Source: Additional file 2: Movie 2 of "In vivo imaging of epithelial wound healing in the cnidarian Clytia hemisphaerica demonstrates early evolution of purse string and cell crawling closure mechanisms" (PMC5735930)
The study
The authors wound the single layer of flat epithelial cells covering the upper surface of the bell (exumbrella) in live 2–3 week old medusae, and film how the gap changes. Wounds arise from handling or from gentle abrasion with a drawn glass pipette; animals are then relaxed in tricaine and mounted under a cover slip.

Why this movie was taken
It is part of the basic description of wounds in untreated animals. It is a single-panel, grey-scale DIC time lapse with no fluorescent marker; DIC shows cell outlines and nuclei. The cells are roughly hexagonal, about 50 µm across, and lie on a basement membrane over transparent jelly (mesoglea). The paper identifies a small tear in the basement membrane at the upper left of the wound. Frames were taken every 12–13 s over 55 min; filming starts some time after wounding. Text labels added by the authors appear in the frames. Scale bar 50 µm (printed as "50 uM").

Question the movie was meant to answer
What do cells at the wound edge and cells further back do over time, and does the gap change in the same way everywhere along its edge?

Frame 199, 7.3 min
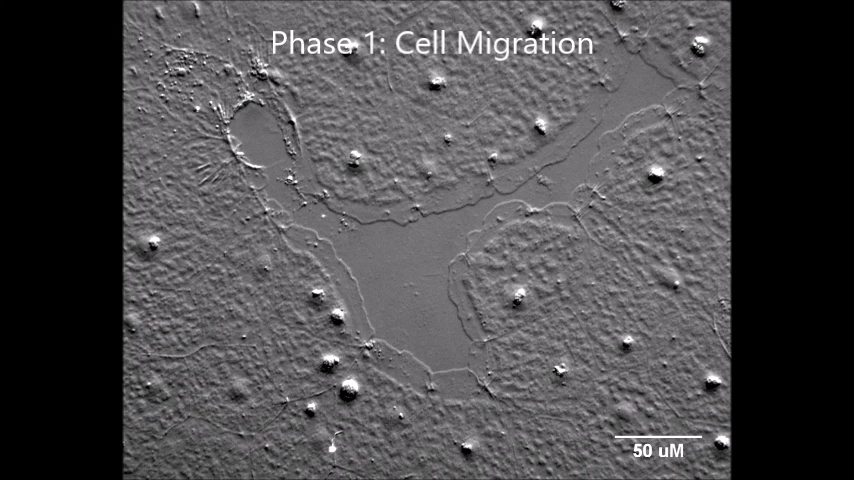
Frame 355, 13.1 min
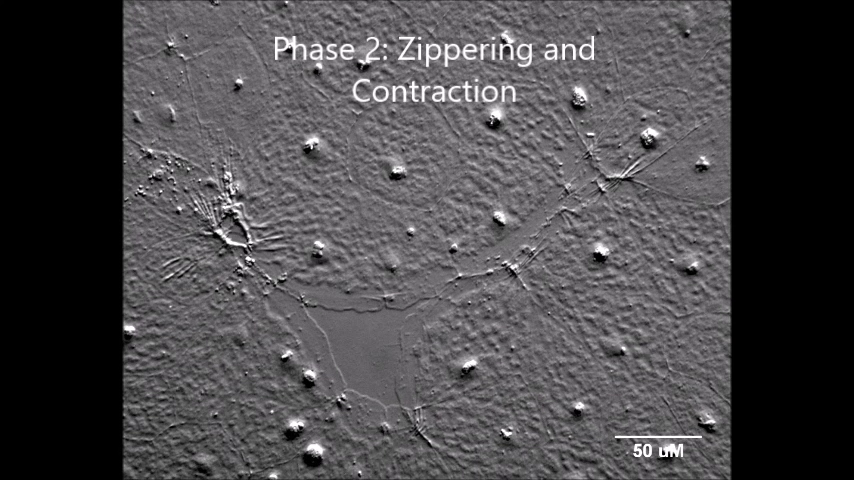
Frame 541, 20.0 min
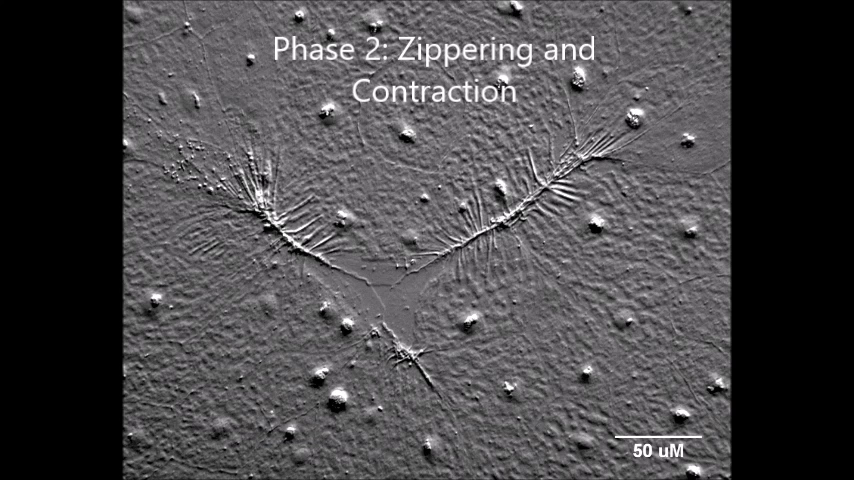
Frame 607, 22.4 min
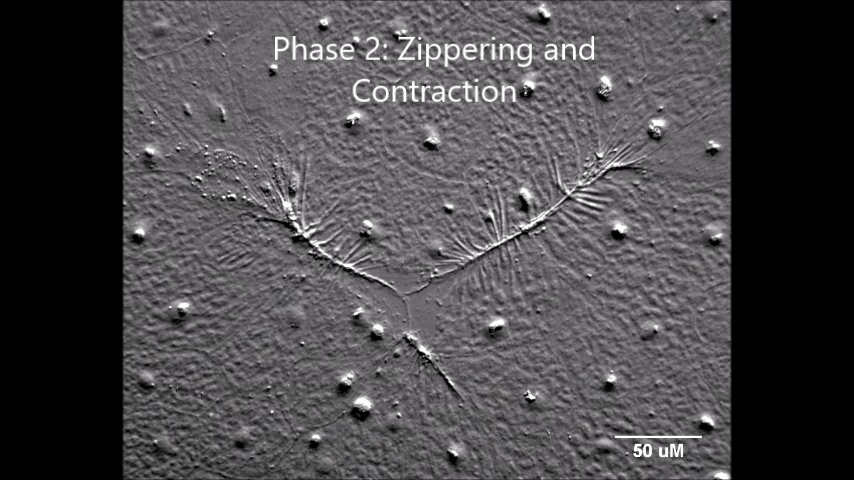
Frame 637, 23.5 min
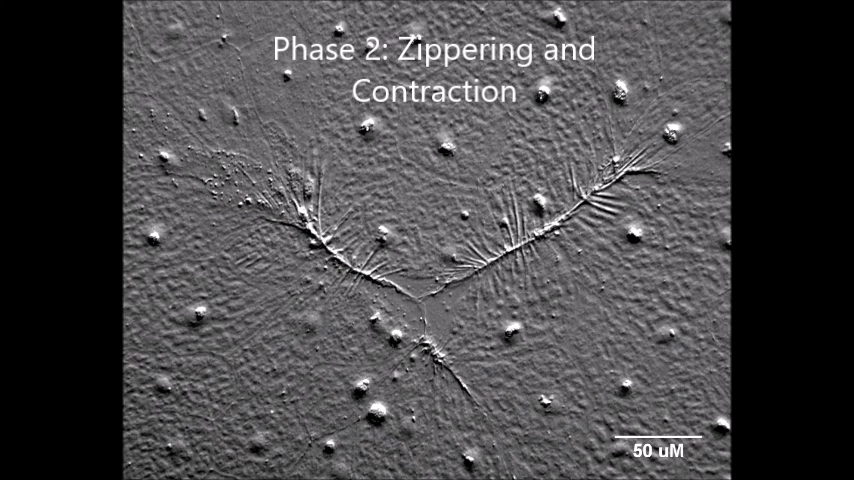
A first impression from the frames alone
Marginal cells appear to lose their free edge before closure, so the edge is carried by fewer cells. Seen: at about 4.7 min the lower bank has two scalloped fronts between notches, each roughly 40-47 um wide by my reading of the contact sheet. The front nearest the right-hand cell narrows to about 20 um by 12.6 min, and its two flanking notches, each now a small star of folds, merge near 20 min. The neighbouring front also shortens strongly. Inference: these cells are not just advancing. Their wound-facing edge is shortened until they are squeezed out of the margin, which could explain how an edge of several cells ends in only a three-line vertex. This would be cell-by-cell margin shortening that begins before the opposing banks meet here. The notes describe folds fanning from this corner but not the loss of edge cells.

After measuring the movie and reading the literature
Corner cells lose their wound-facing edge early
In one corner of one closing jellyfish skin wound, three neighbouring rim cells narrowed their wound-facing sides while the middle of the gap was still open, and they ended as wedges inside the healed sheet.

What could not be tested comes first. The movie has no actin, myosin or junction label, so the cause of the narrowing is not shown. The one myosin-blocked movie is a wound of another shape, and in it a cell lost its whole free edge by zippering alone. Base contraction is therefore not required for a cell to leave the rim.

The observation itself holds. In the lower corner, 3 of 3 fronts narrowed, in 1 wound. From 4.8 to 12.3 min the front nearest the right-hand cell went from 40 to 21 um, its left neighbour from 47 to 31 um, and a third that the reader missed from 34 to 13 um. Loss was greatest nearest the joined corner. The next bank changed by only about 8%, by eye, and two nuclei behind the corner moved about 13% closer. The free edge of the first front was gone at 14.3 min with the gap still open, and the notches merged by about 19 min. Notch A lies on a clear cell border; B and C on fainter ones.

Two steps can be told apart. Until 12.3 min base and free edge shrank together, by 19 and 17 um, and the corner seam did not lengthen. Simple zippering along an unchanged front does not predict that. Then the last 12 um of free edge disappeared while the base lost 3 um, which does look like zippering.

In the DMSO movie, two of four fronts read pinched shut before the gap closed, a third shortened partly and a long one little. In blebbistatin, four fronts read changed by 0-20% and no fold stars formed. This fits a role for contraction but does not prove it. Passive crowding into a corner remains possible.

The cells are not expelled. Their borders fan from the seam as wedges at 37-55 min.

The source paper has much of this. Its Fig 3 traces the same movie, describes contraction of the wound-facing edge and pointed cells, and outlines one of the three corner cells. It gives no widths and places contraction after zippering. A later Clytia paper reports cables between junctions beside advancing lamellipodia, with little contraction at that stage. What remains is a refinement: in this one corner, narrowing began while lamellipodia were still out, in order from the joined corner. Figs 1, 4 and 8 were not opened.

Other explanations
1. Geometry or passive crowding as cells crawl into a corner: about 22% as the whole cause. For: a rim must shorten as a gap closes, and blebbistatin fronts still lose 13-20% in 2 of 4. Against: uneven loss (62, 48, 34% against about 8% next door), fold stars at the notches. No strain map was made, so not excluded.
2. Zippering alone: about 8% as the whole cause, but a proven part. For: B-C lost its last 12 um of free edge while the base lost 3 um; the blebbistatin top cell lost all its free edge with its base nearly unchanged. Against: base narrowing before 12.3 min without seam growth.
3. Front hidden under a neighbour's lamellipodium: about 3%. The notches themselves approach and merge.
4. Debris or scallops taken for junctions: about 3%. Border clear at A, faint at B and C.
5. Pull from the basement-membrane tear: about 3%. It lies at the far end, and the bank nearest it shortens least.
6. Drift, stage move or focus: about 1%. Distances are within one frame and continuous across the stage move (B-C 25 then 24 um, frames 298 and 316).

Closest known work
PMC5735930 (opened, source): nearest. Same movie; contraction of wound-facing edges and wedge-shaped cells already reported. Left over: widths of three corner fronts, their order, and narrowing before local closure.
PMC13329811 (opened; Clytia 2026): junction foci between advancing lamellipodia joined by actin cables, absent in blebbistatin; 'little contraction is evident while lamellipodia are present'. Differs: here fronts lose 34-62% by 12.3 min with lamellipodia out on A-B and B-C, beside a joined corner.
PMC3994776 (opened; fly embryo): myosin-dependent shrinkage of junctions near wounds giving rosettes and intercalation; between cells and rows, not the free wound edge.
PMC7645651 (abstract; opened in a check, no matching passage; beetle serosa): intercalation at a closing leading edge.
Abstracts only: PMC8126771 (mouse neuropore, asymmetric closure), PMC12527913 and PMC4510701 (edge shape chooses crawling or cable).
What is new: a small timing and order refinement, not a new behaviour.

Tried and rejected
First registration script failed; the next wrapped around at the stage move and gave wrong crops, fixed by adding 340 px. MOESM1, MOESM7 and MOESM12 contact sheets do not resolve single fronts.
Went against the reading: free edge lost by zippering alone in blebbistatin, whose bases still fell by up to 20%; last 12 um of B-C free edge lost with little base change; third DMSO front and the long DMSO front did not vanish; cells persist as wedges.
Not done, budget used up: frame-by-frame tracking, strain map, rim cell counts for the whole wound, order of loss in DMSO, fronts on the DMSO right side. The adjacent-bank value (-8%) is from two by-eye readings and may span two cells. Literature searches found no direct match for rim cells dropping out; that is not proof of absence.

